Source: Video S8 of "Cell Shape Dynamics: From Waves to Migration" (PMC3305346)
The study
The authors film Dictyostelium discoideum amoebae, extract each cell's outline with an active-contour ("snake") algorithm, and measure how local boundary shape and motion change over time in adherent and non-adherent cells.

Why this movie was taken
It is an additional example of an aca− cell (adenylyl cyclase A null, AX3 background, makes no cAMP), followed over time on a surface. Cells were normally developed for 5 hours. The paper describes aca− cells as responding to added cAMP, but the stimulus in this movie is not stated. The cell interior (grey to white) is the cytoplasmic dye CellTracker Green. The coloured outline is computed, not a stain: colour gives local boundary curvature, with red for high curvature; the exact scale is not shown. Single panel, 40× objective. Total duration 45 min, no printed clock; frames were probably taken every 4 s, but many file frames are duplicates, so the displayed interval may be about 8 s. Yellow scale bar 5 µm.

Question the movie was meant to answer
How do the cell's overall shape, its position and the pattern of curvature along its boundary behave over time?

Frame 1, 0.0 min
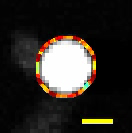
This Dictyostelium amoeba is a single motile cell whose outline is set by a thin actin cortex under the membrane. In such cells, Arp2/3-driven actin polymerisation pushes out pseudopods, myosin II contracts the rear and sides, and adhesion to the surface turns these shape changes into crawling. Five hours of starvation normally bring cells to the stage where they sense cAMP, polarise and stream. Lacking adenylyl cyclase A, this aca− cell cannot make cAMP or relay it to neighbours, though the paper describes such cells as responding when cAMP is added. The movie therefore asks what shape and boundary motion this cell produces over time, whether spontaneously or in answer to a stimulus we are not told about.

At the start the cell is rounded and unpolarised: CellTracker Green fills a nearly circular body about 9–10 µm across, with no pseudopod, tapered tail or obvious front. High-curvature patches alternate with flatter ones all the way round instead of gathering at one end; at this coarse pixel size, much of that patchiness is probably outline noise. Cortical tension is probably dominating over protrusion, but a single frame cannot tell a quiescent or weakly attached cell from one caught between protrusions. The faint signals nearby are possibly dimmer or out-of-focus cells.

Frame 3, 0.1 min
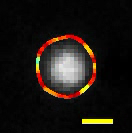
The amoeba keeps its rounded, unpolarised form over these few seconds, with no pseudopod extending and no side retracting. In starved wild-type Dictyostelium a pseudopod grows for about 13 s and a new one starts roughly every 15 s [PMC2668753], so a gap this brief does not show that the cell is quiescent. The view is centred on this cell, so whether it shifts over the surface cannot be read here.

CellTracker Green dims sharply, but the faint neighbouring signals fade with it while the cell's outline keeps its size, so this is most likely an exposure or display change rather than dye loss or cell damage. With the signal no longer saturated, the cytoplasm is brightest centrally and fades toward the margin, as expected if the cell is thick in the middle, probably dome-shaped or nearly spherical rather than spread thin on the surface.

The flatter stretches remain near their earlier positions on several sides, with small shifts that are within outline noise. Curvature therefore still marks no front or rear.

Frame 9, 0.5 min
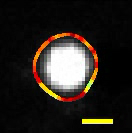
The amoeba remains rounded and unpolarised over these 24 seconds, with no pseudopod and no retracting tail. Starved wild-type cells would usually have started a new pseudopod in this time, about one every 15 s [PMC2668753], so this cell is probably not protruding normally. Because the view follows the cell, drift over the surface cannot be excluded.

The outline widens by roughly 0.7 µm, but real spreading or swelling is doubtful. CellTracker Green brightens steadily over the same frames, the faint neighbouring signals return, and the gain is close to the image resolution, so the snake may simply be settling farther out on a brighter blurred edge. This gradual recovery also fits drifting illumination, focus or display scaling better than a change in dye content.

Two flatter stretches persist on either side of one strongly curved end, while another flat patch disappears. The cortex may be bending slightly into an egg shape there, but without outward growth of a distinct lobe this is not yet a protrusion, nor evidence of polarity.

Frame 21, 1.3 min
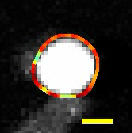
The amoeba still holds a nearly spherical form: over about 50 seconds no side advances steadily and no tail forms. The strongly curved end seen at 0.5 min draws in by about half a micron and blunts, so the egg shape suggested earlier was transient and did not grow into a pseudopod.

CellTracker Green now saturates almost to the outline, which itself hardly widens. Better focus or higher gain explains this more simply than cell growth.

The dimmer signals now look like two neighbouring cells, one of them elongated, close against this cell. Flatter stretches recur on the two sides facing them, and shift when the smaller neighbour's signal does. The cortex may be pressed flat by contact, but the neighbours' fluorescence could equally be distorting the snake there. Flat patches elsewhere come and go between frames, so curvature still marks no front or rear.

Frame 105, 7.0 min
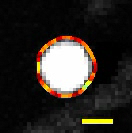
The amoeba stays round for nearly six more minutes, extending no pseudopod and retracting no side. Starved wild-type cells start a pseudopod about every 15 s [PMC2668753], so a mere pause between protrusions now looks unlikely. The genotype may explain much of it: in other work, aca− cells stay rounded after 6 h of starvation and are described as virtually immobile, although they can move up a chemoattractant gradient [PMC3316131]. A tense cortex, poor adhesion or low actin activity could each be the immediate reason.

Neighbours change position around the cell. The smaller one passes to its far side and away, about 15 µm at roughly 3 µm/min relative to this cell, while another dim signal shifts along the opposite flank. The view follows this cell, so its own drift could account for part of that, but the two neighbours also move several microns relative to each other, so at least one of them is probably crawling.

The outline narrows by up to 1 µm early on, then stays near 9.5–10 µm. CellTracker Green in the neighbours fades at the same time, so brightness is a likelier cause than contraction.

The contact explanation for the flat patches now weakens: they recur on flanks with no neighbour beside them, often at the same angles to the image grid, which suggests snake noise.

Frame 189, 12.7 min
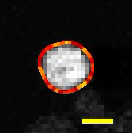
The amoeba remains unpolarised while its outline slowly shrinks and its margin becomes less regular. Its projected area falls by about a fifth across this interval, its diameter going from about 9.7 to 8.9 µm, and this starts by about 8 min, before the dye signal drops. Spreading would widen the footprint, so rounding up, a change in height or focus, or volume loss are likelier. Another aca− cell from the same study, filmed in transmitted light, also narrows while still round, so fading dye need not be the cause.

From about 10.8 min CellTracker Green falls below saturation. The neighbours do not dim as clearly, so a purely global brightness change is less convincing than before; refocusing, a change in height or real dye loss remain possible.

By 11.7 min the flank near a dim neighbour bulges into a rounded corner, with weak dye between the bright body and the outline. This could be a brief, thin protrusion with little cytoplasm, or the neighbour's signal pulling the snake outward. It is gone by 12.7 min, so it did not become a stable front.

Darker patches now appear in the cytoplasm. They may be dye-excluding organelles, perhaps vacuoles, but they change position between frames and are barely resolved.

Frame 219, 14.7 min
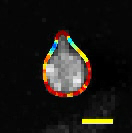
The amoeba breaks its long round phase and polarises in shape, extending a narrow protrusion from the pole facing away from the dim neighbours. From about 13.3 to 14.0 min the body slims gradually into an egg; two flattened shoulders bracket its blunt end by 14.3 min, and in the next 20 seconds the tip advances just over 1 µm. The sharply curved tip now sits between concave flanks, the first curvature pattern clearly beyond outline noise.

Because the tip passes the old margin, this is outgrowth, not a tail left behind. Local actin polymerisation building a pseudopod is the likeliest cause, perhaps aided by contraction of the narrowing body; a pressure-driven bleb remains possible without an actin marker. CellTracker Green reaches the protrusion but is weaker there, as expected if it is thin.

The opposite side keeps its rounded shape and forms no narrowing tail, so this is not yet a crawling cycle. The body's dye also dims further, perhaps from altered height or focus.

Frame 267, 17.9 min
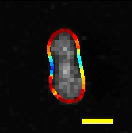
The amoeba now cycles between protrusion and withdrawal, then stretches into a two-lobed shape. The first protrusion pulls back about 1 µm by 15.2 min, so it did not establish a stable front. Protrusions from the same pole follow, one bending sideways at 16.3 min, and by 17.4 min a broader one stands on a neck. Repeated use of this pole suggests that local actin activity, or a weaker cortex, persists there between attempts.

Between 17.4 and 17.9 min the new lobe fills: CellTracker Green becomes nearly even along the cell, so cytoplasm has probably flowed forward, perhaps squeezed by cortical contraction. One flank's concavity shifts about 3 µm toward the opposite end after 16.8 min while the tip advances under 1 µm. This suits a widening protrusion better than a fixed cleavage furrow, though division is not excluded.

The opposite end also moves outward from the cell's centre, by about 1 µm, instead of drawing in. The cell is thus elongating, to roughly 12 µm; whether it also translocates cannot be read while the view follows it.

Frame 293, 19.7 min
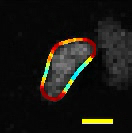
The amoeba turns its two-lobed elongation into a polarised, front-heavy shape. At 18.5 min the end nearest an arriving neighbour bends and probably puts out a thin, dim protrusion beyond the computed outline. By 18.8 min this end is a narrow lobe ahead of a fuller body. CellTracker Green and cell width then shift into it as the other end thins, so cytoplasm is flowing forward, probably through actin-driven front expansion and rear contraction. Concavities on both flanks move about 4 µm rearward along the cell and become shallower by 19.7 min. This weakens the division idea: one lobe empties into the other and the neck never pinches.

The neighbour, first seen ahead of this end, shifts rearward past it by more than 10 µm. The view follows this cell, so that shift could be partly this cell crawling forward and partly the neighbour crawling the other way. Chemoattraction toward the neighbour is possible but untested.

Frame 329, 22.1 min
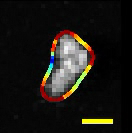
The amoeba is now crawling persistently and then begins to split or turn its front. The camera field's edge comes into view ahead of it and nears by about 1.3 µm between 21.3 and 21.7 min, the first direct evidence of translocation, at roughly 3 µm/min or more. It stops approaching by 22.1 min.

The cell stretches from about 11.5 to over 14 µm by 21.3 min, when a narrow, dimly dyed protrusion leads the body between concave flanks. By 21.7 min CellTracker Green fills that protrusion and it broadens, so cytoplasm probably flows forward behind actin-driven growth. The front then becomes two sharply curved corners joined by a flatter edge, as the cell shortens to about 12 µm. One flank becomes strongly concave while the other flattens, suggesting competing pseudopods or a turn. Pseudopod splitting is common in other crawling Dictyostelium, but neither corner has yet won.

The neighbour drops behind without this front turning to follow, which weakens attraction to it.

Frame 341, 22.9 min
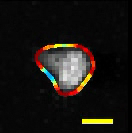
The amoeba abandons its split front and repolarises sideways. Neither competing corner wins. Between 22.4 and 22.6 min both merge into a rounded margin while the cell shortens from nearly 12 to just over 9 µm, probably as frontal actin growth stops and cortical tension draws the cell in. A new protrusion then grows from the flank near the old front, just ahead of the persistent concavity. Measured against the field's edge, it advances about 3 µm in some 16 s, roughly 10 µm/min.

CellTracker Green is nearly absent from the protrusion at 22.8 min, then forms a gradient into it by 22.9 min, so the margin leads and cytoplasm follows. An actin-driven pseudopod fits this steady advance, but a bleb is not excluded.

The opposite flank has withdrawn about 1 µm, starting before the protrusion appears. The cell's centre now moves away from the field edge it had approached, so the earlier direction was not maintained, but one protrusion does not yet establish a lasting new heading.

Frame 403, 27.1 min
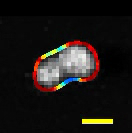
The flank protrusion captures the cell: the amoeba completes a crawling cycle along its new axis, rounds up, then protrudes again from the side that had been leading. It lengthens from about 9.5 to 14 µm by 24.3 min, and to 15 µm by 24.9 min, as CellTracker Green spreads into the protrusion. By 25.0 min this end is the brightest and the old body has narrowed into a dimmer tail, so cytoplasm has flowed forward. Concavities now border the tail instead of the front. Another edge of the field draws nearer by about 3 µm between 22.9 and 25.0 min, confirming translocation.

The amoeba then shortens to about 10 µm at 25.7 min and 7.5 µm at 26.4 min, becoming bright and round. Myosin II-driven tail retraction probably contributes, with the smaller footprint suggesting a thicker cell.

Rounding up does not erase the front. At 26.7 min a lobe poor in dye leaves the formerly leading side, turned roughly 45° from the old axis, close to the 55° typical of pseudopod splitting in other Dictyostelium cells [PMC2920832]. By 27.1 min it has filled, the cell is two-lobed and about 11 µm long, and the lobe's margin has advanced nearly 2 µm from the field edge. Rounding before a two-lobed shape could also suit division, but the unequal lobes and one-sided concavity favour protrusion.

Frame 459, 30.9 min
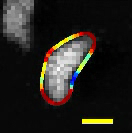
The amoeba makes its new lobe the front and crawls on with the same polarity axis, replacing one protrusion with another instead of rounding up. Between 27.1 and 28.4 min, CellTracker Green and cell width shift into the smaller lobe while the older lobe narrows into a tail. The field edge recedes by nearly 2 µm, giving at least 1.5 µm/min of movement toward the filling end. The concavity stays near the middle of the cell, neither deepening nor pinching, and flattens out by 28.7 min, when one smooth, elongated body remains; this further weakens the division idea.

The cycle then restarts at the same end: a dim tip at 29.6 min is filled and broader by 30.2 min, probably actin-driven growth followed by cytoplasmic inflow. By 30.9 min the cell bends, its leading end swinging toward the flank that again becomes concave, which suggests steering by asymmetric protrusion. The opposite tip is dim, probably a thinning tail, though a protrusion there is possible without a visible field edge.

A neighbour comes into view beside one flank, but the leading end does not turn toward it.

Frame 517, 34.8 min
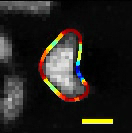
The amoeba probably keeps the same leading end and runs two further stretch-and-shorten cycles, steering first to one side and then to the other. It lengthens to about 14 µm at 31.5 min with cytoplasm gathered at the front, and shortens to about 11.5 µm by 32.8 min. At 33.4 to 33.5 min a lobe poor in CellTracker Green pushes out of the front corner on the neighbours' side, with a concavity behind it; it fills within about 20 seconds and the cell reaches 14 µm at 33.8 min. Actin growth probably leads and cytoplasm follows. The opposite tip is often narrow and dim, as expected of a thin tail.

One neighbour abuts that flank from 31.5 to 33.5 min, so the earlier concavity there could be contact or snake distortion. The later lobe lies ahead of the neighbour and takes up cytoplasm, so it is a real protrusion. This neighbour first shifts frontward, so it crawls itself; others mostly shift tailward, which fits forward crawling of this cell.

By 34.8 min the free flank is deeply concave and a dim lobe turns the front that way, making the cell a crescent after it had shortened to about 11.5 µm. Asymmetric actin growth probably causes this turn, on the opposite side from the 33.5 min lobe. It points away from all visible neighbours.

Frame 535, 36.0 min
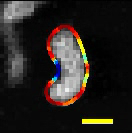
The amoeba zigzags at a persistent front: the turn begun at 34.8 min is short-lived, and a second pseudopod on the opposite side bends the same end back. The first lobe fills with cytoplasm by about 35.2 min. A new concavity then forms on the other flank, and by 35.6 min a margin dim in CellTracker Green leads beside it. Within 24 seconds this lobe also fills, while the first concavity flattens, leaving a crescent curved the opposite way. Local actin growth probably switched sides of the front; alternating pseudopods are common in crawling Dictyostelium.

Two neighbours shift tailward by a similar 5 µm, so this cell is probably crawling toward the lobed end at roughly 4 µm/min. The new concavity deepens while moving about 2.5 µm rearward along the cell, so it may stay nearly fixed over the surface as the front advances.

The earlier turn away from neighbours says little about attraction, since the cell soon bent back toward their side.

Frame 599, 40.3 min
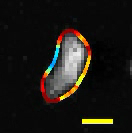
The amoeba completes another crawling cycle at the same front, then makes two successive attempts to protrude from one corner of it. By 36.7 min cytoplasm fills the front half and the tail is narrow and dim in CellTracker Green. The cell straightens and lengthens to over 14 µm by 38.1 min, then shortens to about 9 µm by 39.5 min as the tail draws in, probably through myosin II contraction. During this shortening a front corner poor in dye extends beside a concave flank (38.7 to 39.3 min), but it is largely reabsorbed as the cell becomes compact at 39.6 min. A new dye-poor tip leaves nearly the same part of the front at 39.7 min and is a longer lobe by 40.3 min, with most dye still behind it and one flank concave, so actin growth probably leads and cytoplasm has yet to follow.

One neighbour keeps shifting tailward at about 6 µm/min, and another appears ahead, passes alongside and drops behind faster. Forward crawling is likely, although these cells may also move. The earlier concavity moves rearward about 4 µm, as far as the first neighbour, which supports its being nearly fixed over the surface. The cell does not turn to follow the passing neighbour.

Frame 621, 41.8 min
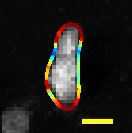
The amoeba runs two protrusion-and-filling cycles in quick succession from the same front, without rounding up between them. The corner lobe fills by 40.6 to 40.8 min, when CellTracker Green becomes nearly even along the body. A second lobe, narrow and poor in dye, then lengthens the cell by about 2 µm within some 15 seconds. It fills and widens by 41.5 min, with the cell just over 14 µm long. Actin growth probably leads again, with cytoplasm following under rear squeezing; a bleb is not excluded.

Each lobe leaves its own concavity. The first moves rearward and is lost by 41.5 min; the second forms a paired neck that shifts about 6 µm tailward along the cell by 41.8 min, leaving most of the cytoplasm ahead of it. A division furrow would not travel this way. One neighbour slides tailward and another enters from ahead, so forward crawling remains likely, although by 41.8 min the second has nearly stopped shifting and its own motion may contribute.

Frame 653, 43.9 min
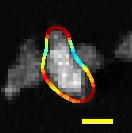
The amoeba keeps its leading end, runs one more stretch-and-shorten cycle, then broadens its front and steers toward one corner of it. It shortens from 14 to about 11 µm by 42.2 min as the paired neck fades, lengthens again to 14–15 µm by 42.6 min with CellTracker Green spread through it, and shortens to about 11 µm by 43.4 min as the tail narrows, probably by contraction.

From 43.2 min a wide margin, poor in dye, surrounds the front, as expected of a thin actin-driven protrusion. It has two corners by 43.4 min; by 43.9 min one prevails, and the cytoplasm bends toward it while the cell lengthens to about 13 µm.

The flank beside that corner turns concave, and the concavity moves nearly 3 µm rearward, together with an abutting neighbour. It could be a surface-fixed bend, a contact imprint or snake distortion, though the bent cytoplasm supports a real turn. Neighbours on both flanks shift 3–4 µm tailward after 43.2 min, so forward crawling at about 5 µm/min is likely.

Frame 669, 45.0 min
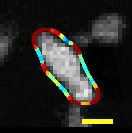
The amoeba ends the movie still crawling with the same leading end: the corner that prevailed at 43.9 min fills, then a new protrusion follows from the front. By 44.1 min CellTracker Green reaches that corner and the cell straightens behind it, so the turn was real. The flank concavity flattens while the neighbour still abuts, which weakens a simple contact imprint.

At 44.7 min a narrow, dye-poor lobe extends from the opposite side of the front. Within about 20 seconds it fills and the cell lengthens from roughly 13 to 15 µm, probably through actin-driven growth followed by cytoplasmic inflow. A field edge appears ahead and comes about half a micron nearer in each of the last two 8-second steps, direct evidence of translocation toward this end at about 4 µm/min; neighbours shift tailward at a similar rate.

New concavities near the rear may mark a narrowing tail, although a dim neighbour touches one.

Over 45 minutes, this cell went from round, with curvature near noise and almost no concave margin, to repeated protrusion, filling and shortening, with curvature concentrated at its ends and about a tenth of the margin concave. The trigger remains unknown.

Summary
This aca− amoeba goes from a round, unpolarised state to repeated crawling cycles, although it cannot make its own cAMP. Until about 13 min it stays nearly circular, 9–10 µm across, probably because cortical tension outweighs protrusion. That state is expected: aca− cells are known to stay rounded and nearly immobile after starvation, yet can move up a chemoattractant gradient [PMC3316131]. From 13.3 to 14.7 min it slims and extends its first protrusion, which withdraws. By 17.9 min it is elongated, and by 21.7 min it is translocating.

A cycle then recurs: a margin poor in CellTracker Green extends, cytoplasm fills it, and the old body narrows to a tail and shortens. Actin polymerisation in front and myosin II contraction behind are the likely drivers, but neither was labelled. The cell changes direction by splitting its front (22.1 min) or replacing it with a flank protrusion (22.9 min). After rounding up (26.4 min) it protrudes again from the formerly leading side, turned about 45° (26.7–27.1 min). After that it probably keeps one leading end until 45 min, steering with protrusions on alternating sides, most clearly at 33.5, 34.8 and 36.0 min.

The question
The movie answers clearly for shape and curvature, only partly for position. The cell is round through 12.7 min, then cycles between compact and stretched forms, from about 7.5 µm (26.4 min) to 15 µm (24.9, 45.0 min). Curvature on the round cell is close to noise, with under 2% of the margin concave. From about 14 min high curvature gathers at the ends and protrusions, and about 10% of the margin is concave. Concavities form beside new lobes and often travel 4–6 µm rearward along the cell (18.5–19.7, 35.5–37.0, 40.8–41.8 min), though one simply flattened in place (27.1–28.7 min). A second aca− cell from the same study (Video S7) shows the same order: round for about 9 min, then elongated with concave margins. The view follows the cell, so its full path is not visible. Field edges show translocation at 21.3–21.7, 22.9–28.4 and 44.9–45.0 min; from about 33 min the surroundings drift tailward by roughly 50 µm, about 4 µm/min, though part of that may be the neighbours' own movement.

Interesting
1. The late switch to motility. The cell narrows from about 8 min and its dye signal falls from about 10.8 min, before polarity appears, so it may have changed height or attachment; added cAMP, settling or refocusing could also explain the sequence. The S7 cell, filmed without dye, also narrowed while round, so the narrowing may be real. The shape switch is certain, its cause unknown. Recording the stimulus time and filming contact area with interference reflection microscopy would help.

2. Concavities possibly fixed over the surface. From 36.0 to 36.9 min one moved rearward about 4 µm, as far as a neighbour did, suggesting that the cell crawls past a stationary bend, perhaps set by adhesion or alternating pseudopods. Confidence is low to moderate, since neighbours move too. Surface-bound beads, and comparison with non-adherent cells, would test this.

3. Protrusions lead and cytoplasm follows, often within 10–25 seconds. The sequence recurs many times, so I am fairly confident of it; whether the margins are thin actin-filled pseudopods or blebs is open. Fast imaging of an F-actin reporter with a membrane marker would separate them, and myosin II inhibition or mutants would test whether contraction drives the filling.

